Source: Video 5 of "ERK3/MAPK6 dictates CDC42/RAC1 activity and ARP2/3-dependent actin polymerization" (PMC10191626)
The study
The authors ask whether ERK3, an atypical MAP kinase, has a role in the actin cytoskeleton and cell movement, using human mammary epithelial cells and breast cancer cells with normal or reduced ERK3.

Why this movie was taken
It is one of a pair (Videos 5 and 6) of tumours in living mice, one with control cells (shCo) and one with ERK3 knockdown cells (shERK3). By caption order this one is probably the control, but no label in the frames confirms it. Human MDA-MB231 breast cancer cells expressing GFP (green) were injected into the mammary gland of female NSG mice and grown for 4-5 weeks. The tumour was exposed by skin flap surgery under anaesthesia and filmed by multiphoton microscopy (880 nm, 25x). A 100 µm deep stack was recorded from the tumour capsule every 2 min for about 30 min; images were registered to correct for breathing movement. Single panel; the printed clock runs from 0 to 28 min. It is unclear how the 64 file frames map onto these time points. The scale bar length is not stated.

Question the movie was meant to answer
Do tumour cells in the living tumour move or extend protrusions over half an hour, and how many do so?

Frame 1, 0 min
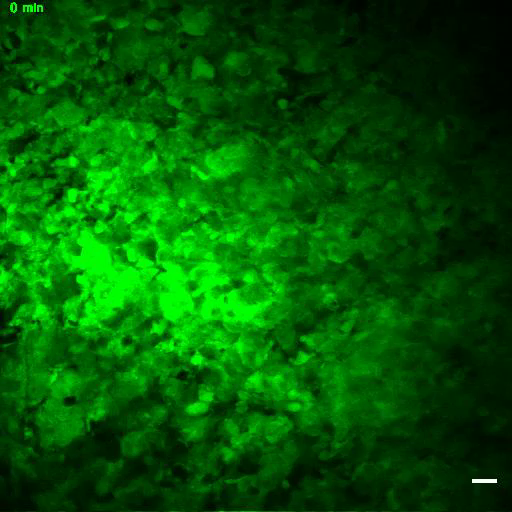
This is a living breast tumour, a xenograft of human MDA-MB231 cells that has grown for weeks in the mammary gland of a mouse lacking T, B and NK cells. GFP marks the tumour cells, while the host's vessels, fibroblasts, macrophages and matrix are unlabelled. The mouse is alive under anaesthesia, so its blood probably still supplies much of this tissue, although nothing here shows flow and some regions may be short of oxygen.

From other work, these mesenchymal-like cells move by polymerising branched actin at the front, under Rac1, Cdc42 and Arp2/3, while myosin contraction brings up the rear. The experiment asks whether ERK3 supports this machinery inside a tumour, where crowding and matrix limit movement. This is probably the control tumour.

At time zero the tumour cells are densely packed, and many are angular or irregular, as if moulded by their neighbours. A few are elongated, such as the slender cell above the brightest cluster, but shape alone does not show that a cell is migrating. Dark gaps between cells probably hold vessels, stroma or cells with little GFP. In the brightest cluster the saturated signal hides cell borders, so protrusions will be easier to judge around its edges and beside the gaps. Motility itself cannot yet be judged.

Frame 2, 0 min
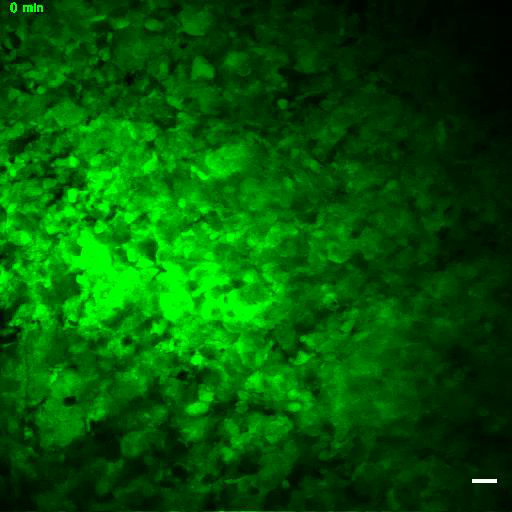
The tumour cells have not changed visibly: the clock still reads 0 min, and the cells and the dark gaps between them keep the same outlines and positions, including in the dimmer region beside the brightest cluster. This is probably the same time point shown again, so the stillness says nothing about whether the cells are motile. Their actin could be turning over within seconds, but cytoplasmic GFP would reveal that only once a cell's outline moved. The first real test of protrusion or migration comes when the clock advances.

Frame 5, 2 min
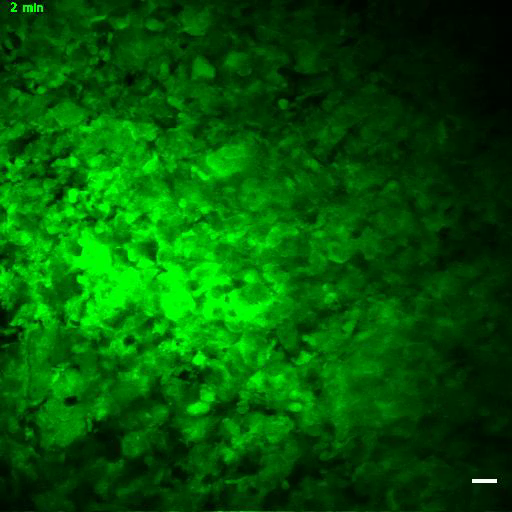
The tumour cells have held their places through the first real two minutes: the brightest cluster, the slender cell above it and the angular cells further out keep the same neighbours, and none has crossed even one cell width. Two minutes is too short to call them immobile. In other MDA-MB-231 tumours in mice, fast cells travelled 22-250 µm per hour, while slow cells with small protrusions made only 2-15 µm per hour (PMC4227649). Protrusions can extend faster, but no clear one has appeared.

The best candidate for local change is the dark gap below the cluster, whose edge was compact and is now more irregular, although its dark core is no smaller, so it has not clearly been filled. Bordering tumour cells could have reshaped its edge by actin assembly. More probably breathing did it: at the gap's level all the tissue across the full width of the view has slipped sideways together by less than a tenth of the scale bar, which separately crawling cells would not do. Continued one-way filling would favour protrusion.

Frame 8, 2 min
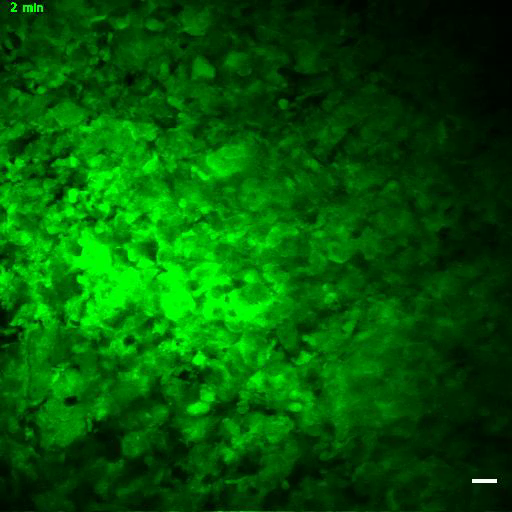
The tumour cells show no change, and the clock still reads 2 min, so this is probably the same recorded moment held on screen rather than a further period of stillness. The gap below the brightest cluster keeps its irregular outline, but that neither supports nor weakens the idea that bordering cells reshaped it, because no new biological time seems to have passed.

In the dimmer tissue beside the cluster, one cell has a thin, brighter curved edge facing a dark space. The edge could be a thicker margin of GFP-filled cytoplasm or an overlapping neighbour; cytoplasmic GFP alone cannot show whether actin is assembling there. With its border clear and some open space next to it, this cell is a better place to look for a protrusion than the saturated cluster once the clock advances.

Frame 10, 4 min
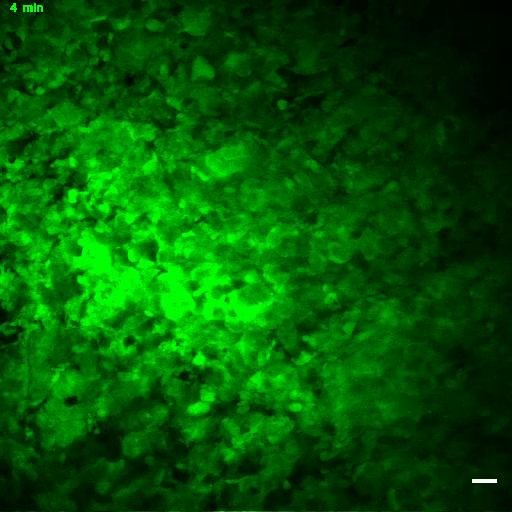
The tumour cells still hold their positions at four minutes: the slender cell, the angular cells and the brightest cluster keep the same neighbours, and no cell has migrated visibly. Dense packing and attachment to neighbours and matrix probably restrain them, although slow creeping could still escape detection over so short a time.

The gap below the cluster shows no filling, which gives no support to an advancing protrusion there. The cell with the bright curved margin has not extended into its dark space either. A better candidate has appeared toward the tissue's lower margin, where a small GFP-positive bump now sits at the edge of a dark space. It could be a cell edge or bleb pushing in, or the top of a rounded cell just entering the viewed layer.

The largest differences lie to the left of the cluster, where several cells lose sharpness together and the dark spaces among them change shape. Because many neighbours change at once without one edge clearly advancing, the tissue has probably shifted slightly with breathing, rather than many cells remodelling their actin in concert.

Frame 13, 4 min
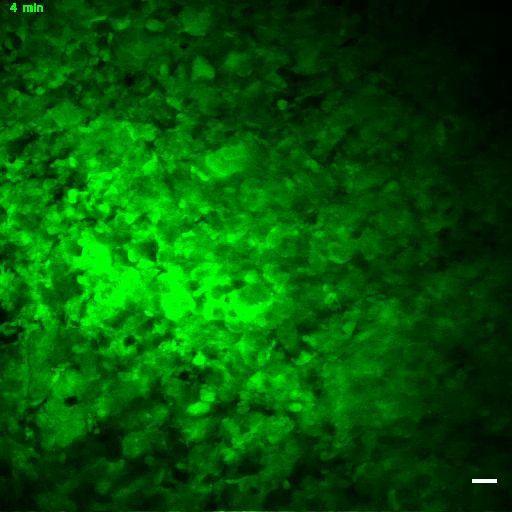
The tumour cells show no change, and the clock still reads 4 min. This is probably the same recorded moment held on screen, so the stillness adds nothing to the case for or against motility. The gap below the brightest cluster and the dark spaces to its left keep their outlines, leaving open whether their earlier changes came from protruding cells or a small shift of the tissue.

The slender cell lies against a much larger, broad GFP-positive body. This could be one enlarged cell, since MDA-MB-231 cells can form polyploid giants, for example after treatment with cobalt chloride, which mimics low oxygen (PMC4690326), or several cells overlapping so closely that cytoplasmic GFP hides their borders. The slender cell has a clearer outline and darker tissue along part of its side, so lengthening or displacement relative to this large neighbour would be a useful sign of movement at later times.

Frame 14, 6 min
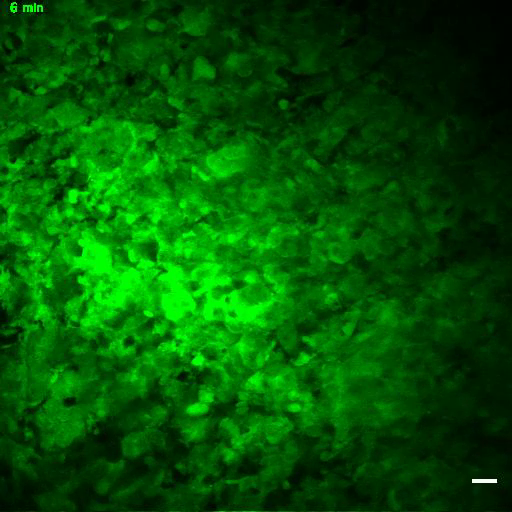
The tumour cells remain in place at six minutes, with no visible migration. The slender cell has neither lengthened nor slid along its large neighbour, and the angular cells and saturated cluster keep their arrangement. The cells are probably still held by adhesion and crowding, although creeping of a micrometre or two could go unnoticed.

Just beneath the cluster, a small oval cell, only faint at the start, now stands out mainly because its own signal has risen step by step, while the cell itself has not moved. Above and to the left of the cluster, a broad rounded body with a bright curved margin has become easier to see, and that margin now continues further around the body. Its size suggests a large tumour cell or a tight group, but it is unlikely to have formed in two minutes. Both changes fit more of these cells entering the viewed layer better than cells rounding up or protruding. The gap below the cluster shows no filling, but the small bump at the dark space near the tissue's lower margin is still there and slightly fuller, so it remains a candidate.

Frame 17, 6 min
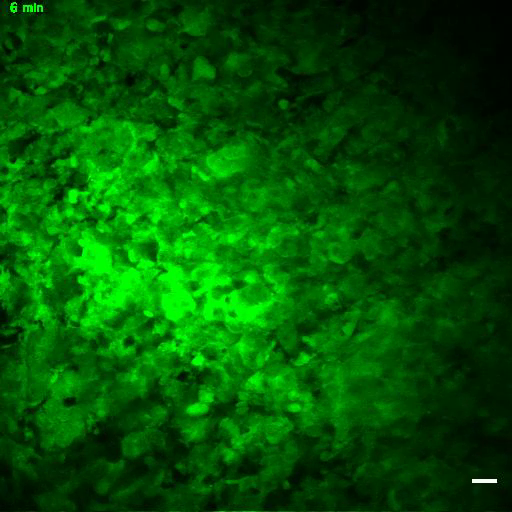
The tumour cells show no change, and the clock still reads 6 min, so this is probably the same recorded moment held on screen. The slender cell, its large neighbour and the dark gaps keep their outlines, which adds no evidence for or against motility.

Away from the cluster, beyond the large body, a small, compact, round GFP-positive cell sits at the edge of an elongated dark space. Most tumour cells here are angular and pressed together, so this one probably has fewer contacts shaping it. It could be rounded for division, weakly attached, dying, or simply a larger cell cut near its tip; a host macrophage that has engulfed GFP-positive debris is also possible. The dark space may be a vessel or a strand of unlabelled stroma, but nothing here shows flow or matrix. If the cell is motile, it could move along that border or extend a process into it at later times.

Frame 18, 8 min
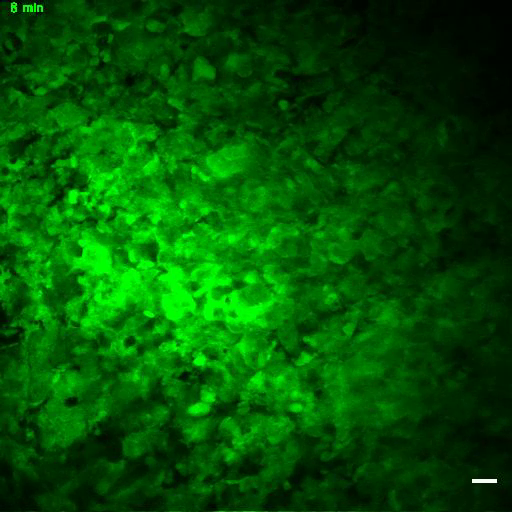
The tumour cells still hold their neighbourhood at eight minutes, and no cell has migrated on its own or extended a clear protrusion. Below the brightest cluster, a bright angular cell, a larger oval cell and a dark hole have all slipped the same way by less than a tenth of the scale bar, while the small oval cell just under the cluster stays put. A crawling cell would change its place relative to its neighbours. Here the slip runs across the full width of the tissue at that level, so breathing probably moved the tissue during the scan.

The bright curved margin of the large rounded body is as clear as at 6 min, with a compact bright spot now at its lower end, but it has not reached beyond the body. That fits a cell border or a thicker fold of cytoplasm better than an advancing edge. A round gap below the cluster looks slightly clearer, so bordering cells show no sustained growth into it. The small round cell beside the elongated dark space has not moved along it or extended a process.

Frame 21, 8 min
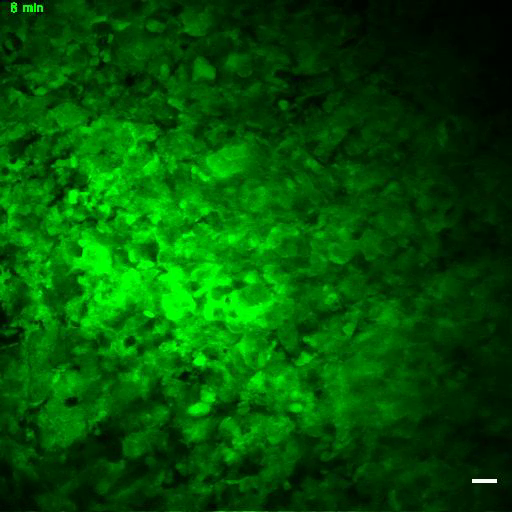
The tumour cells show no change, and the clock still reads 8 min, so this is probably the same recorded moment held on screen. It adds nothing to the evidence for or against motility.

At the side of the brightest cluster, a large oval body with weak GFP is partly wrapped by much brighter signal. It could be a tumour cell expressing less GFP and enclosed by strongly expressing neighbours, or the large nucleus of one bright cell; an unlabelled host cell with tumour signal above or below it is also possible. Without a nuclear or membrane marker, these cannot be told apart.

Just below, several narrow, tapered cells lie side by side near a thin dark cleft, and a brighter pointed cell borders that cleft. Such tapering may simply reflect compression by neighbours. A tip that advances along the cleft while the cells around it stay put would be better evidence of protrusion.

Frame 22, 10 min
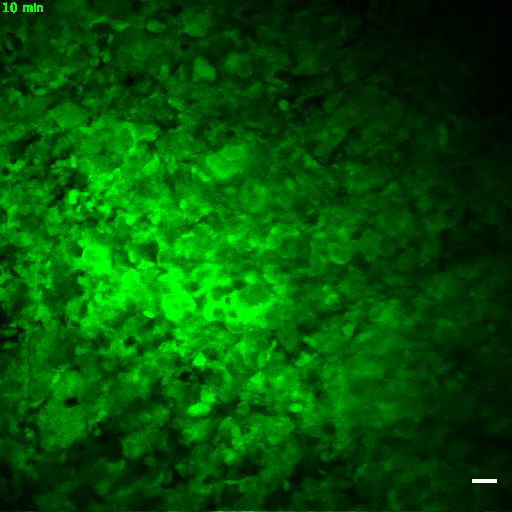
The tumour cells still keep their neighbours at ten minutes, and none has clearly migrated. The curved margin of the large rounded body above and to the left of the brightest cluster has kept its length and brightness since 6 to 8 min. A growing lamellipodium should keep advancing, so a stable border or fold is more likely. A round dark hole near the tissue's left edge has sharpened, which suggests that a slightly different layer is coming into view there.

Near the tissue's lower margin, the rounded GFP-positive body at the edge of the dark space is fuller, and the dark space now lies more to its side. It may be a bleb or cell edge pushing in, or a rounded cell emerging into the viewed layer.

The pointed cell beside the thin cleft has not advanced along it, and the small oval cell under the cluster and the small round cell by the elongated dark space stay put. Ten minutes without displacement argues against fast locomotion in the cells that can be followed, but slow cells at 2-15 µm per hour (PMC4227649) would cover at most 2.5 µm in this time and could escape notice.

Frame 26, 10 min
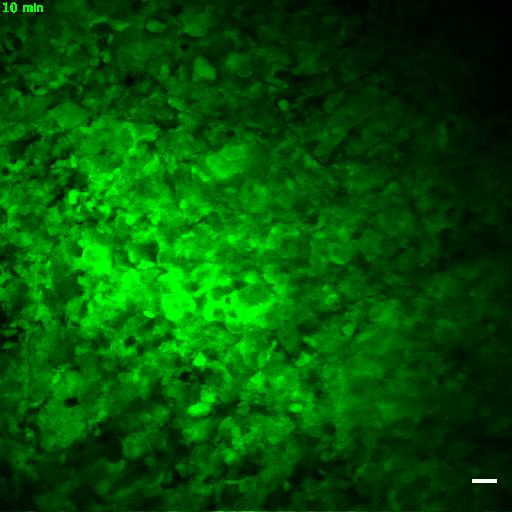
The tumour cells show no change, and the clock still reads 10 min, so this is probably the same recorded moment held on screen. It adds no evidence for or against motility.

Below the brightest cluster, beyond the dark gap, two bright GFP-positive cells touch end to end, one larger and oval, the other smaller. They could be sisters from a recent division, since sisters inherit similar amounts of GFP, but their unequal size and the lack of a visible division leave chance neighbours just as likely; they could also be two lobes of one cell.

Nearer the cluster, a narrow, curved GFP-positive band arches around dimmer tissue. It may be an elongated cell bent around a neighbour or a long process from a cell beside it. Cytoplasmic GFP cannot separate these, but a free end that lengthens or retracts while its neighbours stay put would point to active protrusion.

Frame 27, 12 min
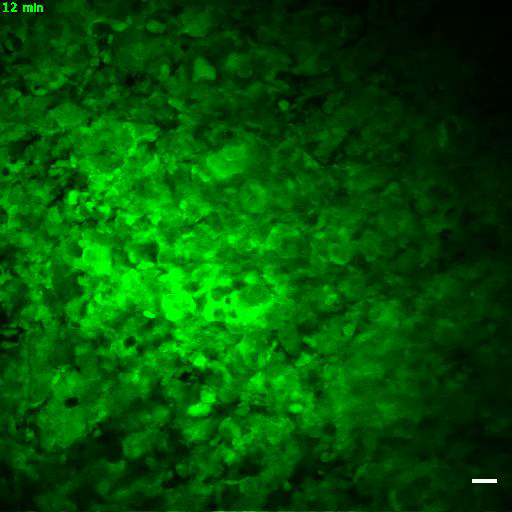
The tumour cells still keep their neighbours at twelve minutes, and none has clearly migrated. The small oval cell under the brightest cluster is now brighter and slightly longer, about half the scale bar, but its centre has not moved and its surroundings keep their brightness, so more of its body has probably come into view rather than one end having crawled forward.

The left part of the cluster has dimmed since the start while its right part has hardly changed. Within the less saturated signal, several small, round dark spaces are better defined. They may be vacuoles, unlabelled host cells or gaps between cells; nuclei are less likely because untagged GFP is small enough to enter them, although the form of GFP used is not stated. The curved margin of the large rounded body holds.

Near the tissue's upper left, a row of small rounded bodies is becoming joined by a thin GFP-positive bridge. It could be a slender process filling with cytoplasm, or one long cell coming into the viewed layer. Any migration remains too slow to detect here, probably because crowding and adhesion hold most cells in place.

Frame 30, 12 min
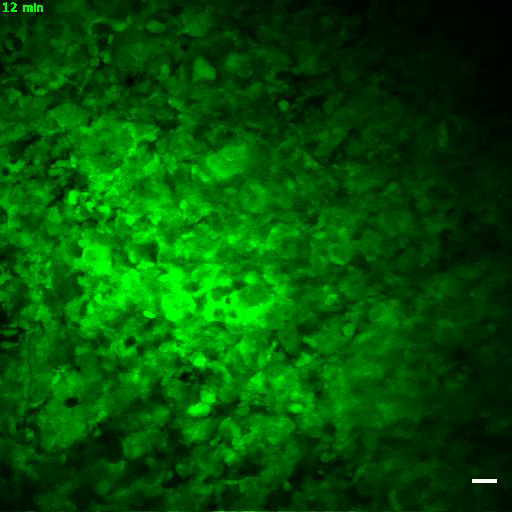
The tumour cells show no change, and the clock still reads 12 min, so this is probably the same recorded moment held on screen and adds no evidence for or against motility.

The ring-like cell beyond the brightest cluster has a rim of GFP around a dimmer, uneven centre. It could be a cell with a large vacuole, a tumour cell wrapped around a dimmer or unlabelled cell, or several cells curved around a small vessel or strand of stroma. A nucleus is a weaker explanation for the dim centre, because untagged GFP usually enters nuclei. The ring's outline is clear enough that a local bulge or break in its rim at a later time would be easier to read as cell activity than changes inside the saturated cluster.

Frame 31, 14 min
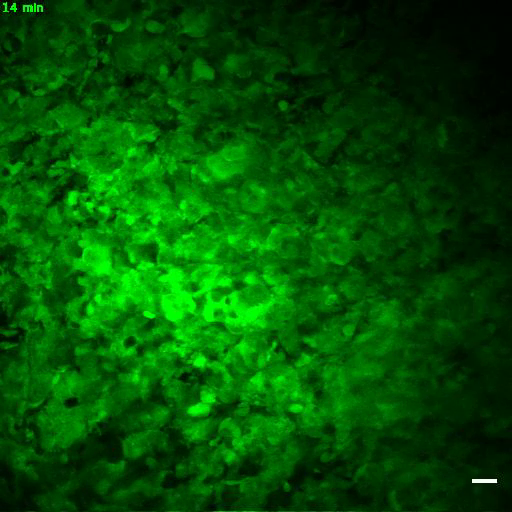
The tumour cells remain anchored among their neighbours at fourteen minutes, halfway through the recording, and none has crawled to a new place. The small oval cell under the brightest cluster, the round hole below it and the straight-sided dark gap above it all hold position, so adhesion and crowding still appear to dominate.

The large rounded body's curved margin, steady from 6 to 12 min, now begins to fade, its lower part most, without having advanced. Near the tissue's upper left, the thin strand is more continuous: it runs through bodies that were already lined up there, while others beside the line fade. It could be a slender cell process, but both its ends were already marked by bodies and no tip has travelled outward, so a different layer has probably come into view. The rounded body near the tissue's lower margin is now clearly outlined, about half a scale bar across, and the dark space lies on its far side.

Up and to the left of the cluster, a group of small, compact GFP-positive bodies beside a dark cleft stays put. They may be small cells, cut ends of larger cells or fragments of dying ones.

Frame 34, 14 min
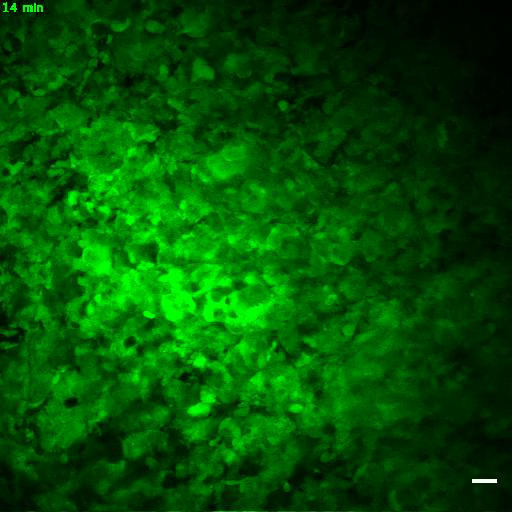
The tumour cells show no change, and the clock still reads 14 min, so this is probably the same recorded moment held on screen. It adds no evidence for or against motility.

Next to a ring-like cell above the brightest cluster, a broad GFP-positive body carries a fine, curved brighter line across its interior. The line could be the border where two tumour cells overlap, or a fold or ruffle on the surface of one large cell. Cytoplasmic GFP brightens wherever cell material is thicker, so it cannot tell these apart or show actin directly. A ruffle should travel or fade over a few minutes, whereas a contact between cells should persist.

Further from the cluster, a wedge-shaped cell stands out against dimmer tissue. Its corners may be moulded by neighbours or be short, blunt protrusions; one corner lengthening while the cell body stays put would favour protrusion.

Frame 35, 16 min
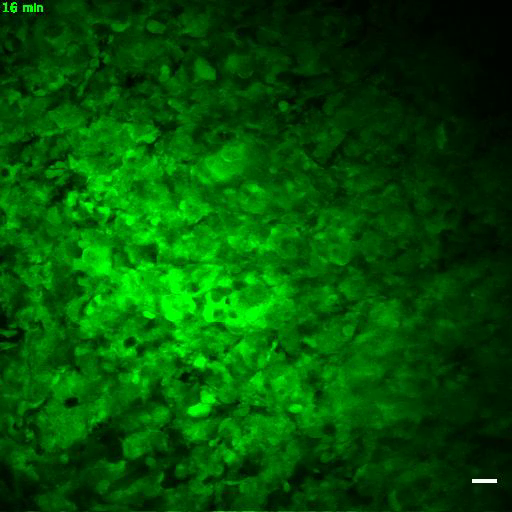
The tumour cells still keep their neighbours at sixteen minutes, and no cell has clearly migrated. The small oval cell under the brightest cluster, the round hole below it and the bright pair touching end to end all hold position, so the cells behave as a confined, cohesive tissue.

Among candidates for local activity, a thin, curved GFP-positive strand toward the tissue's lower left, beside a dark cleft, looks longer and more continuous, partly by joining a patch that was already there. The strand near the upper left is now unbroken. Either could be an extending process, but the clefts nearby sharpen at the same time, so a slightly different layer has probably come into view.

In the broad body above the cluster, the fine line has become most of a small ring. A travelling ruffle would have moved or faded, so a rounded border, such as an overlapping cell or a vacuole, is now more likely. The slender cell against this body has dimmed markedly in place. The wedge-shaped cell's lower corner has thinned rather than lengthened; this could be a retracting edge or a thinner slice of the same cell, and tissue at its level also slipped sideways together.

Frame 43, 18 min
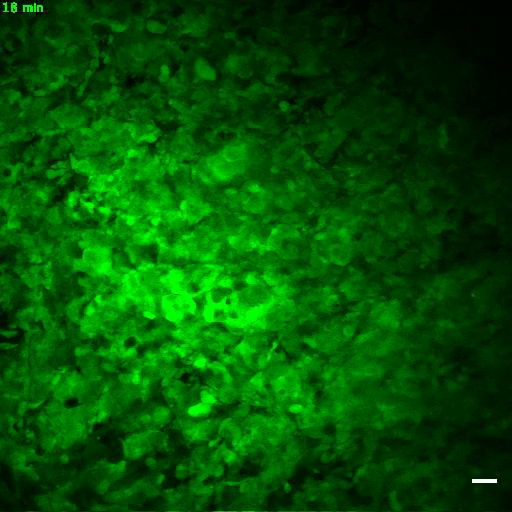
The tumour cells remain confined at eighteen minutes: the small oval cell under the brightest cluster, the round hole below it and the bright end-to-end pair hold their places, and no cell has clearly migrated.

The thin strand toward the tissue's lower left has not clearly grown from one end, so its apparent lengthening at 16 min now looks even less like an advancing protrusion. Up and to the left of the cluster, narrow finger-like GFP-positive bodies beside a dark cleft look fuller and less separated. They could be cell processes thickening as cytoplasm enters them, but they do not clearly reach further into the cleft, and the compact bodies just below lose definition at the same time. Tissue at the level of the fingers also slipped sideways together, so a small shift of the tissue remains more likely.

The wedge-shaped cell looks slightly rounder, with its thinned lower corner still faint. This could be a minor loss of tension or a different slice through the cell. The small ring in the broad body persists, again favouring a rounded border over a travelling ruffle.

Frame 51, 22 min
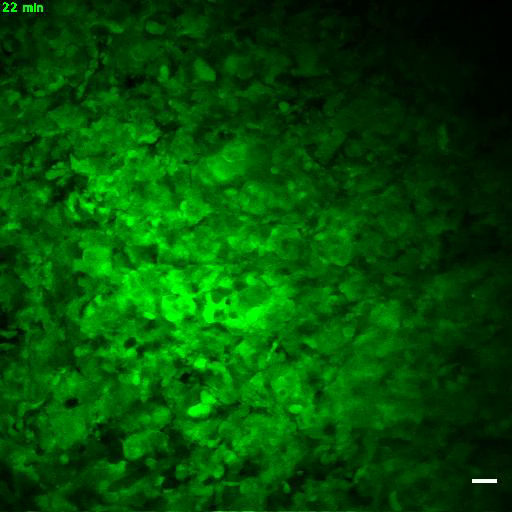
The tumour cells that can be followed stay confined at twenty-two minutes: the bright end-to-end pair, the round hole below the brightest cluster and the wedge-shaped cell keep their places.

The best candidate for local activity is the group of compact GFP-positive bodies beside the dark cleft, up and to the left of the cluster. Over two successive time points, the brightest compact body dims at one end and joins the body below it, so that together they look like one curved band with a dark space alongside. A cell there could be bending or shifting along the cleft by assembling actin, where it has more room than in the packed tissue. However, the group has not entered the cleft, and no single tip can be followed.

The bright rim of the ring-like cell beyond the cluster fades over the same interval as a larger outline around it sharpens, while the left part of the cluster keeps dimming and the small oval cell under it stays put. A slow change of layer could therefore also have exposed a longer section of a curved cell already there. If the band lengthens further while surrounding cells stay unchanged, protrusion would become more likely.

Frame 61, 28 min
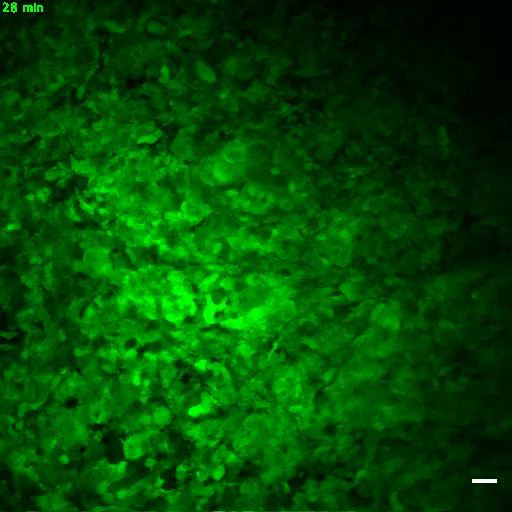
The tumour cells that could be followed end the recording confined, none having clearly moved a cell width or exchanged neighbours. The round hole below the brightest cluster and the dark spaces inside it still hold position, so crowding and adhesion probably dominate.

The main change lies toward the lower margin and lower left, where several small, rounded GFP-positive cells brighten and become sharply outlined in place, and an oval cell already turning angular gains a crisper edge. The bright end-to-end pair now looks like one tapered body, which makes two lobes of one cell more plausible. These changes build up gradually while the left part of the cluster dims, as expected if the viewed layer has tilted or drifted, although cells rounding up could look similar.

Beside the dark cleft, the curved band has brightened and lengthened away from its original position while its upper end faded, so its signal has moved along its length by about half the scale bar. This keeps it a candidate for a shifting cell or process, but an obliquely lying cell cut at a new depth would do the same. The wedge-shaped cell has lost its lower corner and looks narrow and oval.

Any ERK3 effect can be judged only against the paired tumour.

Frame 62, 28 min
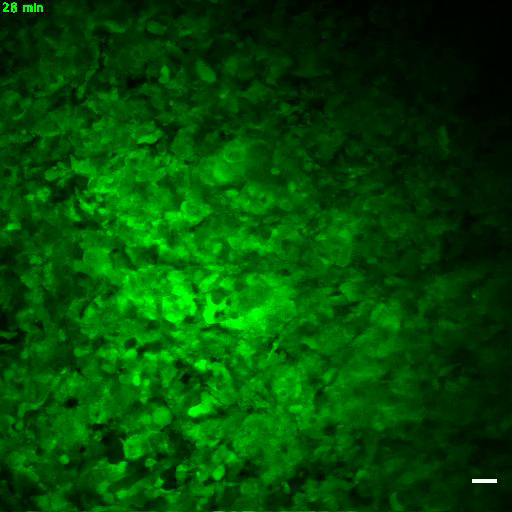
The tumour cells show no change and the clock still reads 28 min, so this is probably the final recorded moment held on screen. It adds no evidence for or against motility.

In the brightest cluster, one intensely GFP-positive body has short arms that run between the rounded dark spaces. The arms could be protrusions, but they could equally be cytoplasm squeezed between unlabelled host cells, or several bright cells meeting around gaps. The dark spaces they border have held position since they became distinct at 12 min, which favours a shape moulded by neighbours over arms that are actively extending and retracting.

The view is probably a single section through the tumour rather than a projection of the stack. At several time points breathing displaced whole strips of tissue across the full width while the rest stayed still, which a projection of many sections would tend to blur out. A slow drift in depth can therefore explain many of the gradual changes, but it does not exclude small local cell activity. Sustained migration remains unseen.

